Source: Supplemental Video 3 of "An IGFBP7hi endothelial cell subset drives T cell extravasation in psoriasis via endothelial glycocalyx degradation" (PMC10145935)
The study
The authors compare endothelial cells from healthy and psoriatic human skin, and use mice and cultured cells to test what the secreted protein IGFBP7 does to the endothelium, to its sugar-rich surface coat (the glycocalyx) and to its interaction with T cells.

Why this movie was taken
It is one of three movies of a flow assay that imitates T cells moving through a blood vessel. HMEC-1 cells (a human dermal microvascular endothelial line) were grown to confluence on the bottom of a flow chamber. Here they were pretreated with recombinant human IGFBP7 for 3 h, then given fresh medium; the companion movies show control cells and cells treated with glycocalyx-degrading enzymes. Human blood CD4+ T cells stained with calcein-AM (green, live-cell dye) were pumped through at 1 mL/min and filmed by fluorescence microscopy. No stain is described for the HMEC-1 layer in this assay. Single panel; no clock or scale bar is visible in the frames supplied, and the frame interval is not stated.

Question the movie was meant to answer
How do T cells move over, and interact with, an endothelial layer pretreated with IGFBP7 under flow?

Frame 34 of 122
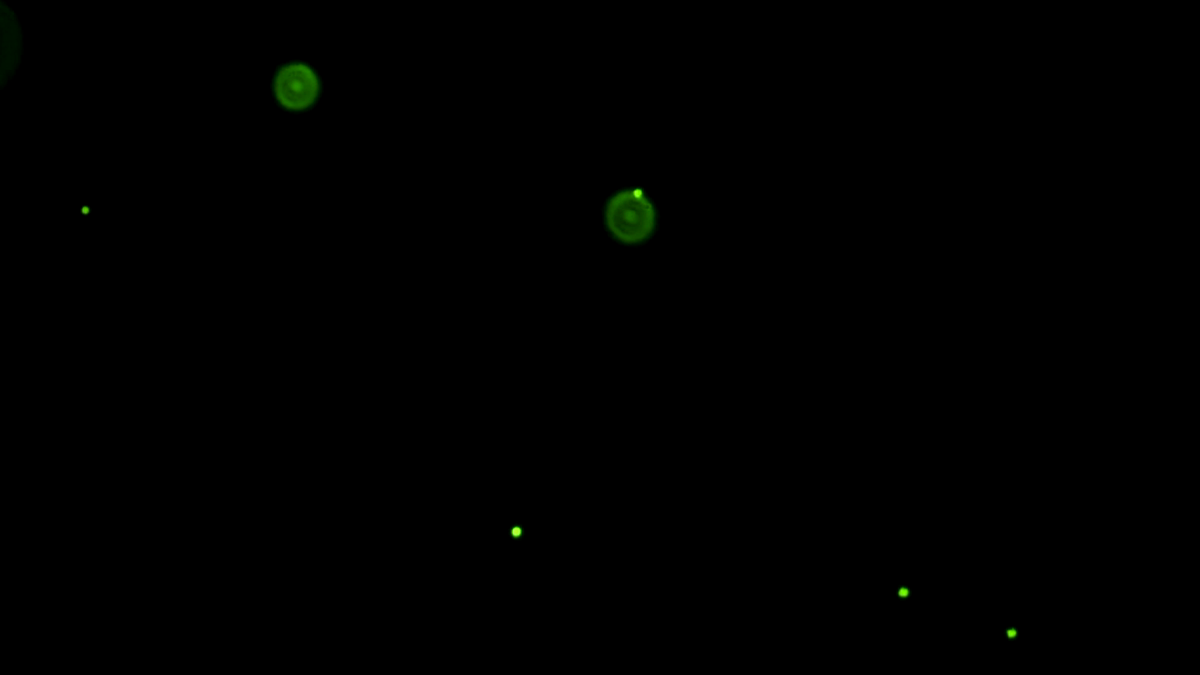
The system is a model of a skin microvessel wall: CD4+ T cells flow over a confluent HMEC-1 monolayer, which is unstained and so invisible here. In vessels, flow carries T cells past the endothelium, and they slow or stop only if bonds form faster than shear breaks them. From other work, selectins support brief tethering and rolling, while the integrins LFA-1 and VLA-4 hold cells firmly on ICAM-1 and VCAM-1. The endothelial glycocalyx, rich in heparan sulfate and hyaluronan, can stand taller than these receptors and limit contact. The experiment asks whether IGFBP7 changes that barrier or the adhesiveness beneath it; because the medium was replaced before flow, any effect should come mainly from the conditioned endothelium, not from free IGFBP7 acting on T cells.

In this frame, T cells are sparse and separate. Five are compact, sharp calcein-bright points, so they retain dye and probably lie close to the endothelial surface. The broad, ringed discs are probably T cells far out of focus, in the stream or on the opposite wall, rather than enlarged cells. One sharp cell overlaps a disc, which need not mean contact. None is streaked, but a single frame cannot distinguish arrested, rolling or drifting cells.

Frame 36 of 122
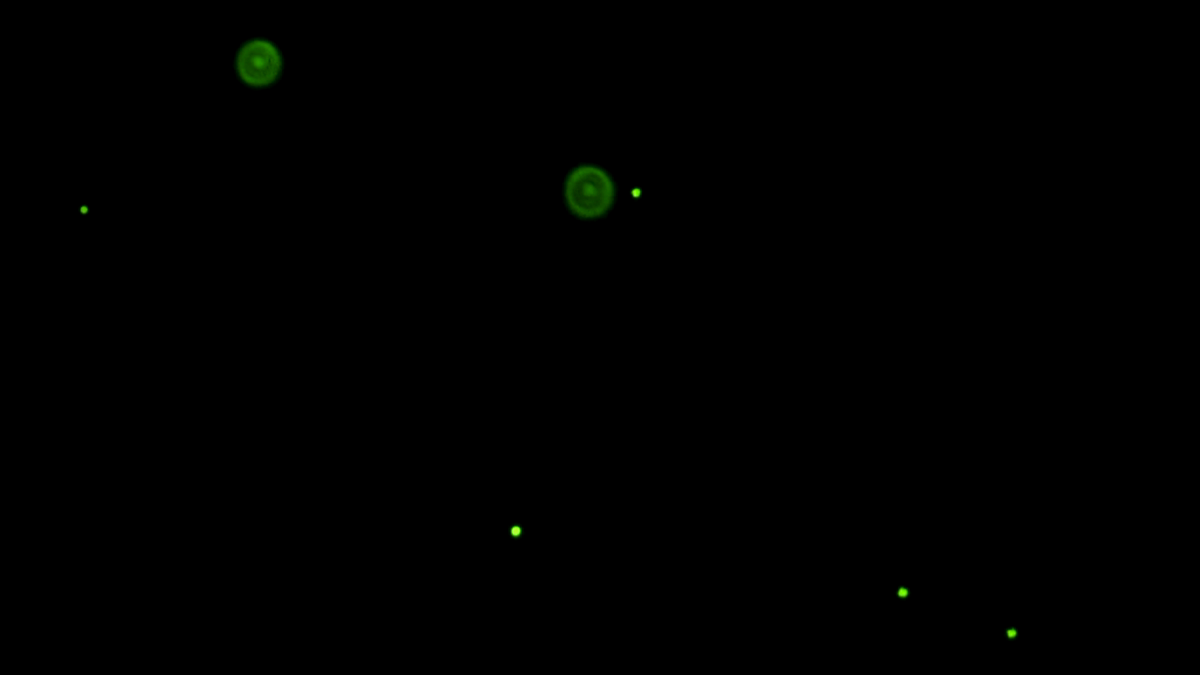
T cells now separate into two behaviours: some are carried by the stream, while others are held, or almost held, at what is probably the endothelial surface. The two out-of-focus cells travel in parallel, each by roughly five in-focus cell diameters, as expected for unbound cells at similar heights in laminar flow. A third has left the field downstream. This rules out the earlier possibility that these cells were stuck to the opposite wall.

The five sharp cells are not all still. The cell farthest upstream does not move, but the other four creep downstream by about a twelfth to a fifth of a diameter, and the largest step belongs to the cell that the passing disc overlapped. That step is still some twenty-five times shorter than the disc's, so the two cells were probably at different depths and the retained one was not carried along.

Arrest would fit stable bonds, perhaps LFA-1 or VLA-4 with endothelial ligands, resisting drag; creep would fit bonds that break and reform. Yet flow is slowest beside the wall, so near-wall drift could also explain the creep. Nor can this interval attribute retention to IGFBP7 without the control movie.

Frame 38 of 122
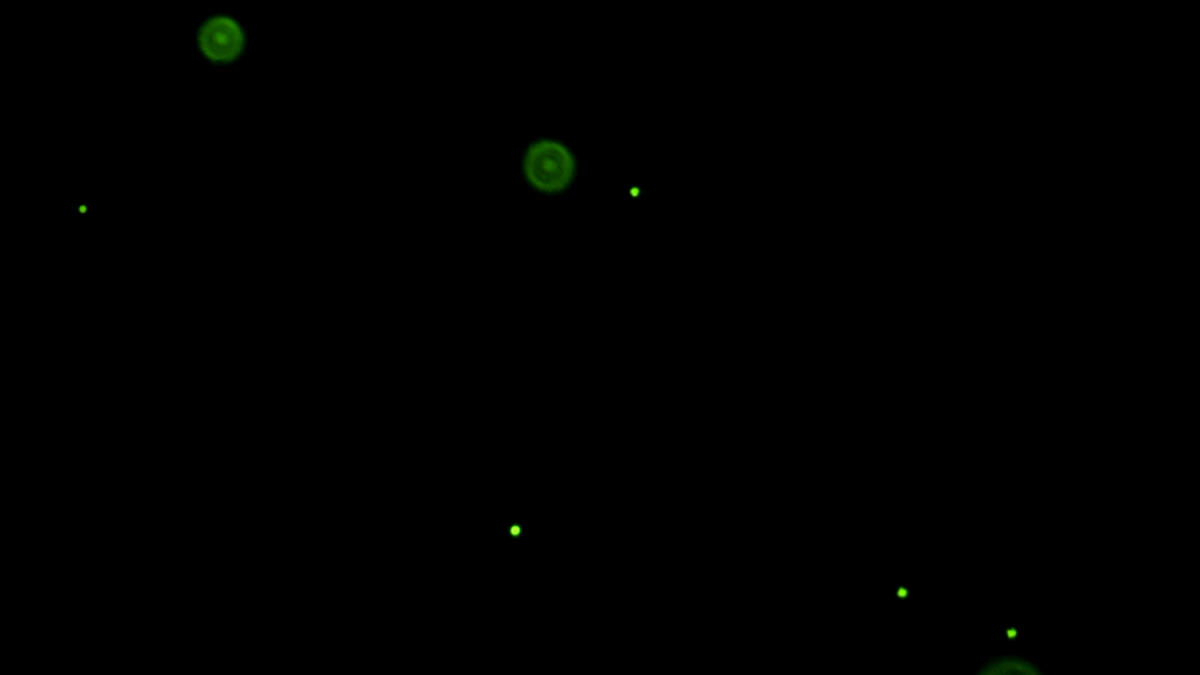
The two T-cell populations persist: unbound cells keep travelling with the stream, while the five near the presumed endothelial plane are held back, one completely and four partly. The two free cells each advance another five or so in-focus cell diameters, in the same direction and at nearly the same rate as before. This steady, parallel transport shows that flow continues, so the sharp cells are not slow because the pump stopped. A third free cell enters from upstream. Its broader, dimmer blur suggests it lies farther from focus, so its closeness to a sharp cell is probably only in projection.

The cell farthest upstream again does not move, which under continued drag favours stable adhesion. The other four repeat their small downstream steps of less than a quarter of a diameter. Bonds breaking and reforming could slow them this much, but an unbound cell beside the wall could also move many times more slowly than those in midstream, so a longer track is needed. No new capture or detachment occurs here, and how the five were first retained is not shown.

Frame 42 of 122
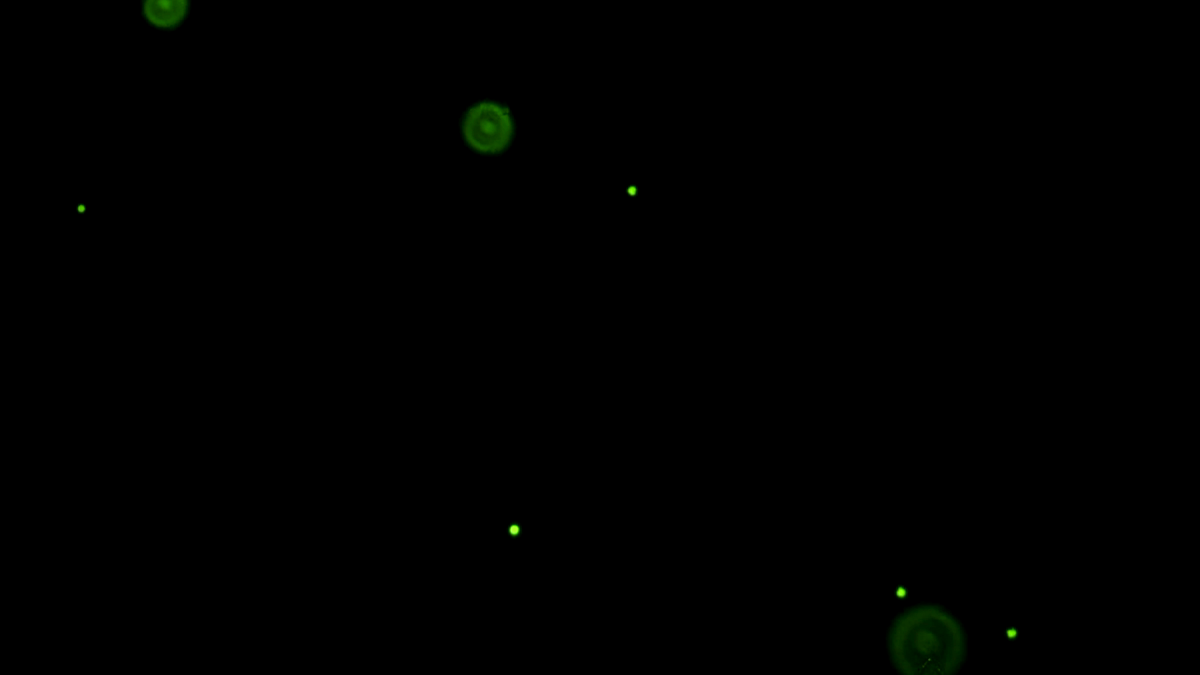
The free T cells now reveal the velocity gradient expected in this flow. The third free cell, the most blurred, travels about a third farther downstream than the other two, which keep moving in parallel; the least blurred is the slowest of the three. If blur reports distance from the endothelial plane, these cells ride at different heights, with viscous drag against the wall slowing the lower ones. This supports the earlier view that the third cell is farther from focus, and it moves from beside the sharp cell farthest upstream toward the next retained cell without visibly disturbing either.

The five sharp cells remain. The one in the middle of the field creeps downstream by roughly a third of its diameter, some twenty-five times less than its free neighbour. Three others creep about half as far, and the cell farthest upstream again does not move. The repetition of these small steps makes real creep likely: bonds may be breaking and reforming as the cells roll or crawl, although near-wall drift remains possible. Only the motionless cell fits firm adhesion without qualification. No capture or release occurs, so how IGFBP7 pretreatment affects either step remains open.

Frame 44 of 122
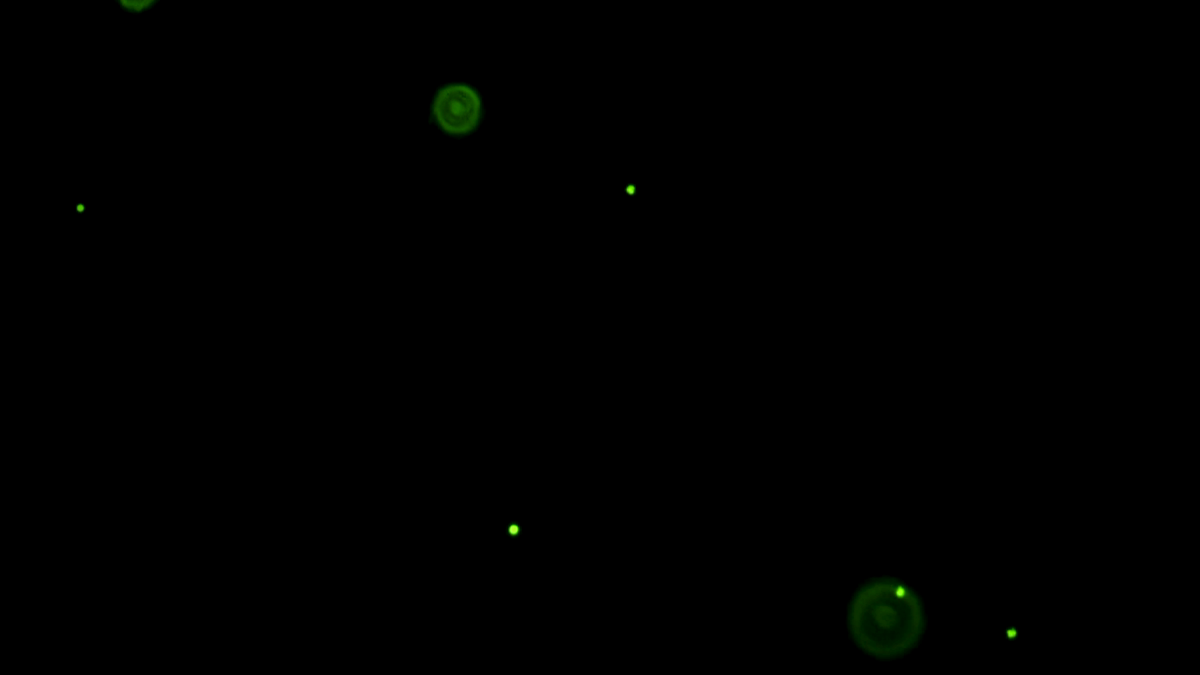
The free T cells remain in the stream and show no sign of settling toward the endothelium. The most blurred one again travels about a third farther than its less blurred neighbour, roughly five against four in-focus cell diameters, which supports the velocity gradient inferred earlier. Neither disc shrinks clearly, so both cells probably keep their heights. Receptor bonds reach only tens of nanometres, so cells at such heights cannot sample the HMEC-1 surface; thinning of the glycocalyx could affect only cells that come to the wall.

The five sharp cells are still retained. The faster cell's blurred image now overlaps one of them, yet that retained cell moves only about a tenth of a diameter, fitting different depths. The cell in the middle of the field creeps by about a fifth of a diameter, the remaining two by about a tenth or less, and the cell farthest upstream by nothing measurable. Rolling through short-lived bonds would give this mixture of slow creep and arrest, but so could near-wall drift beside one firmly bound cell. No capture or release is visible.

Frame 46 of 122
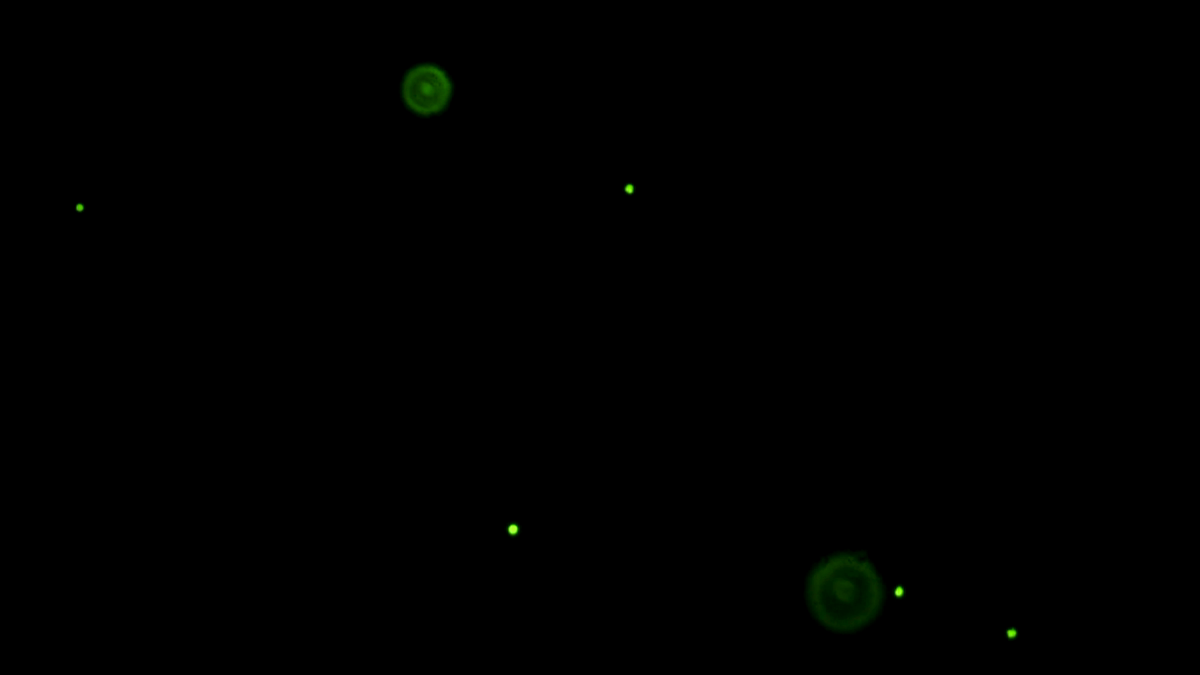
One retained T cell quickens while the flow does not, which suggests that its hold on the surface has weakened. The sharp cell that the faster free cell had overlapped now moves downstream by about a sixth of a diameter, nearly twice its previous step, although the free cell upstream of no obstacle travels the same distance as before. Loss of some bonds would do this; so would a slightly larger gap above the glycocalyx, or a brief disturbance from the passing cell, although that cell seems to lie at another depth.

The sharp cell between the two free cells moves by a similar amount, roughly twenty-four times less than its slower free neighbour. Two others creep about half as far, while the sharp cell farthest upstream shows no measurable movement. This difference argues against drift of the whole field. Cells of similar size at one surface feel similar drag, so the stationary cell is probably held by stable bonds, whereas the creeping cells may be rolling, crawling or drifting unbound along the wall.

The most blurred free cell again outpaces the less blurred one by about a third, and the third has left downstream. No capture or release occurs, so IGFBP7's effect on either remains untested here.

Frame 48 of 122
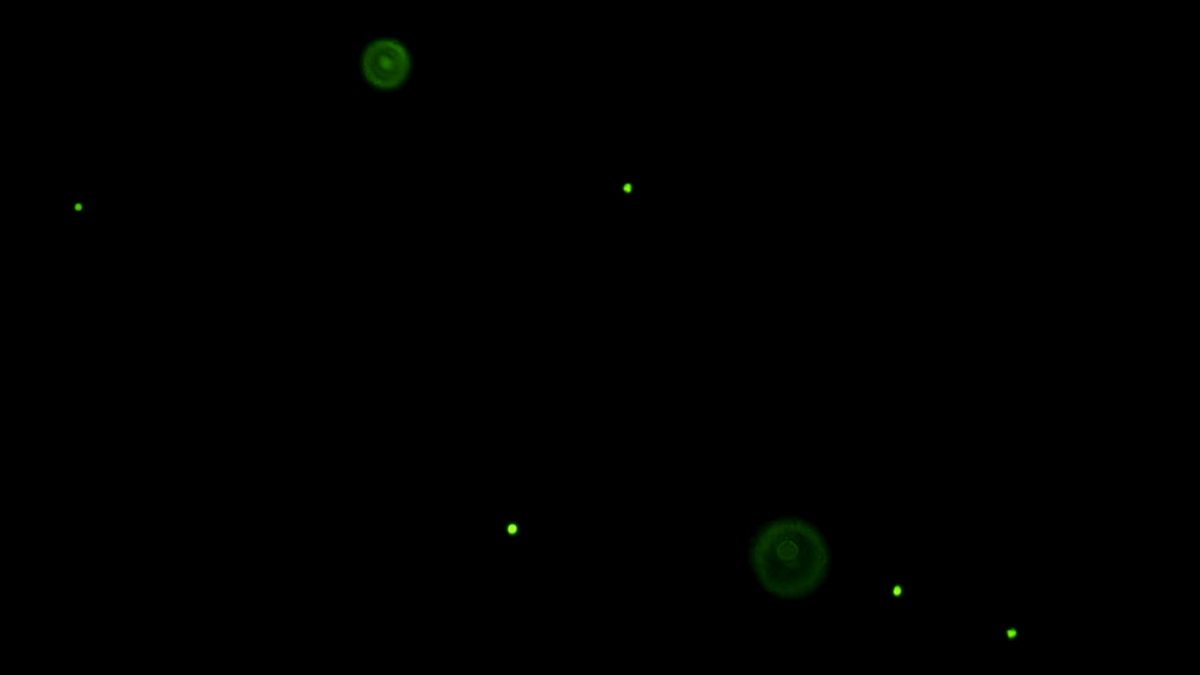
Four of the five T cells near the endothelium creep with the flow, while one stays arrested. The sharp cell nearest the slower free cell shifts downstream by about a quarter of its diameter, and the one just behind the more blurred free cell by a similar amount, so it keeps the faster pace it has just taken up. The two others move about half to three quarters as far. The sharp cell farthest upstream again stays in place, so this is not field drift.

The direction is informative: in other work, CD4+ T cells that had arrested on ICAM-1 mostly migrated against flow, whereas on VCAM-1 alone they went downstream (PMC6527389). Downstream creep of these still-compact cells therefore gives no sign of LFA-1-guided crawling and fits drag-driven rolling better, with bonds breaking behind and forming ahead. Unbound drift along the wall remains possible because the slower free cell moves only about twenty times farther.

The two free cells keep their speed difference and blur, so neither is approaching the HMEC-1 layer. No capture or release occurs.

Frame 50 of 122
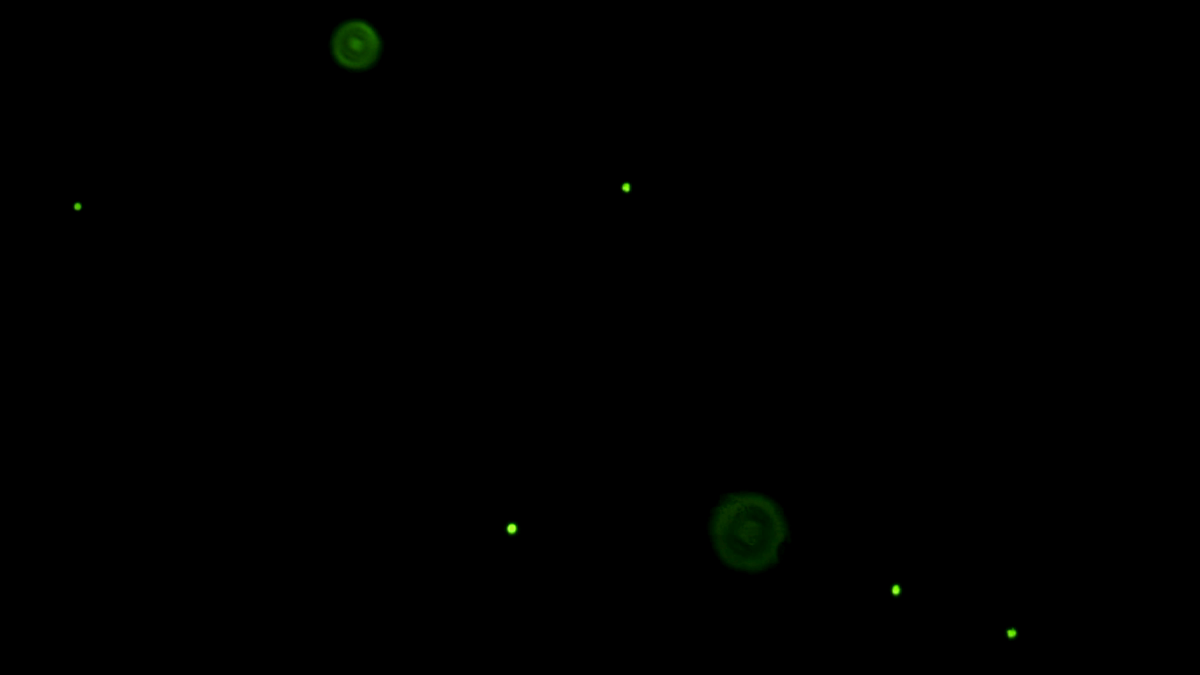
The T cells near the endothelium keep behaving unequally, with slow creep in some and arrest in another. The sharp cell just behind the more blurred free cell shifts downstream by about a fifth of its diameter, much as in the last interval, and the one nearest the slower free cell shifts by a similar small amount. The sharp cell farthest upstream again holds its place, so stable bonds probably balance drag on it.

Repeated small steps make real creep likelier but do not prove rolling. In near-wall flow generally, an unbound cell almost touching the surface would lag twenty-fold behind one riding roughly ten cell radii higher, so drift could give a similar ratio. Bond-mediated rolling should show irregular pauses and steps, which these shifts are too small to resolve.

The two free cells keep their speed difference and blur, so neither is settling. No capture or release occurs, so IGFBP7's effect remains unjudged.

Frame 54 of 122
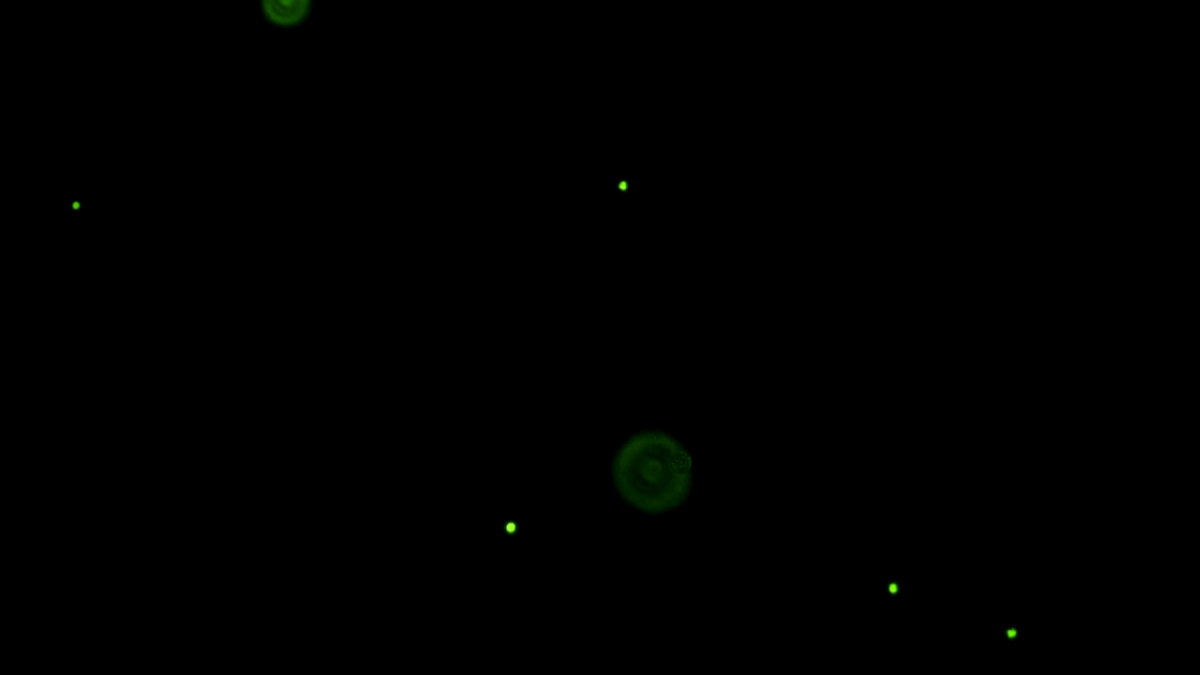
The T cells near the endothelium now separate more clearly into slow movers and a firmly held cell. The creeper nearest the arrested cell and the one in the middle of the field each move downstream by about 0.4 of a diameter over this double-length interval. Their displacement is accumulating, so creep is real rather than jitter. The central cell and the one farthest downstream also creep, by about a sixth to a quarter of a diameter. Only the cell farthest upstream does not move, which still fits bonds balancing drag.

The faster creepers lag the slower free cell about 25-fold. Fast bond turnover could brake them this way. Over this interval their progress shows no clear stop-and-go, so unbound near-wall drift remains possible; but the earlier quickening of one of them, with no change in the free cell, is not what drift over a smooth, uniform surface would give.

The slower free cell is leaving the field, and the other stays about a third faster. No capture or release occurs; comparing creep and arrest with the control movie could test IGFBP7's effect.

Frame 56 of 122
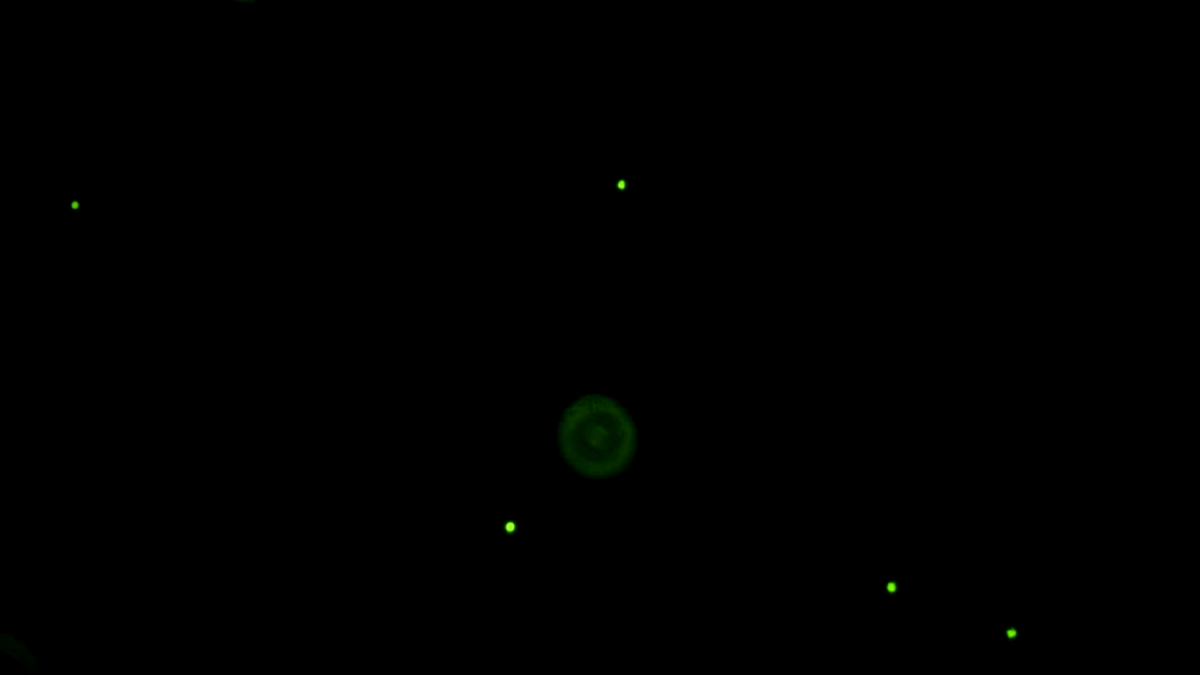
The free T cells keep crossing the field without capture. The slower one has almost completely left, while the blur of its faster companion is unchanged, so that cell is not settling. A very faint arc at a corner of the field is probably another unbound cell, still farther from focus. These crossings say little about endothelial adhesiveness, since cells so far above HMEC-1 cannot present integrins or selectin ligands to it.

Near the endothelium, the cell farthest upstream still resists drag. The two faster creepers each move downstream by roughly a fifth of a diameter, close to their latest pace, and the other two by about half as much. Two well-separated cells now creep at nearly the same rate, as near-wall drift would predict, yet one of them was much the slower a few steps ago. Bonds that change in number, or an uneven gap above the endothelium, would explain that history more easily than drift at a fixed height. No capture or release occurs.

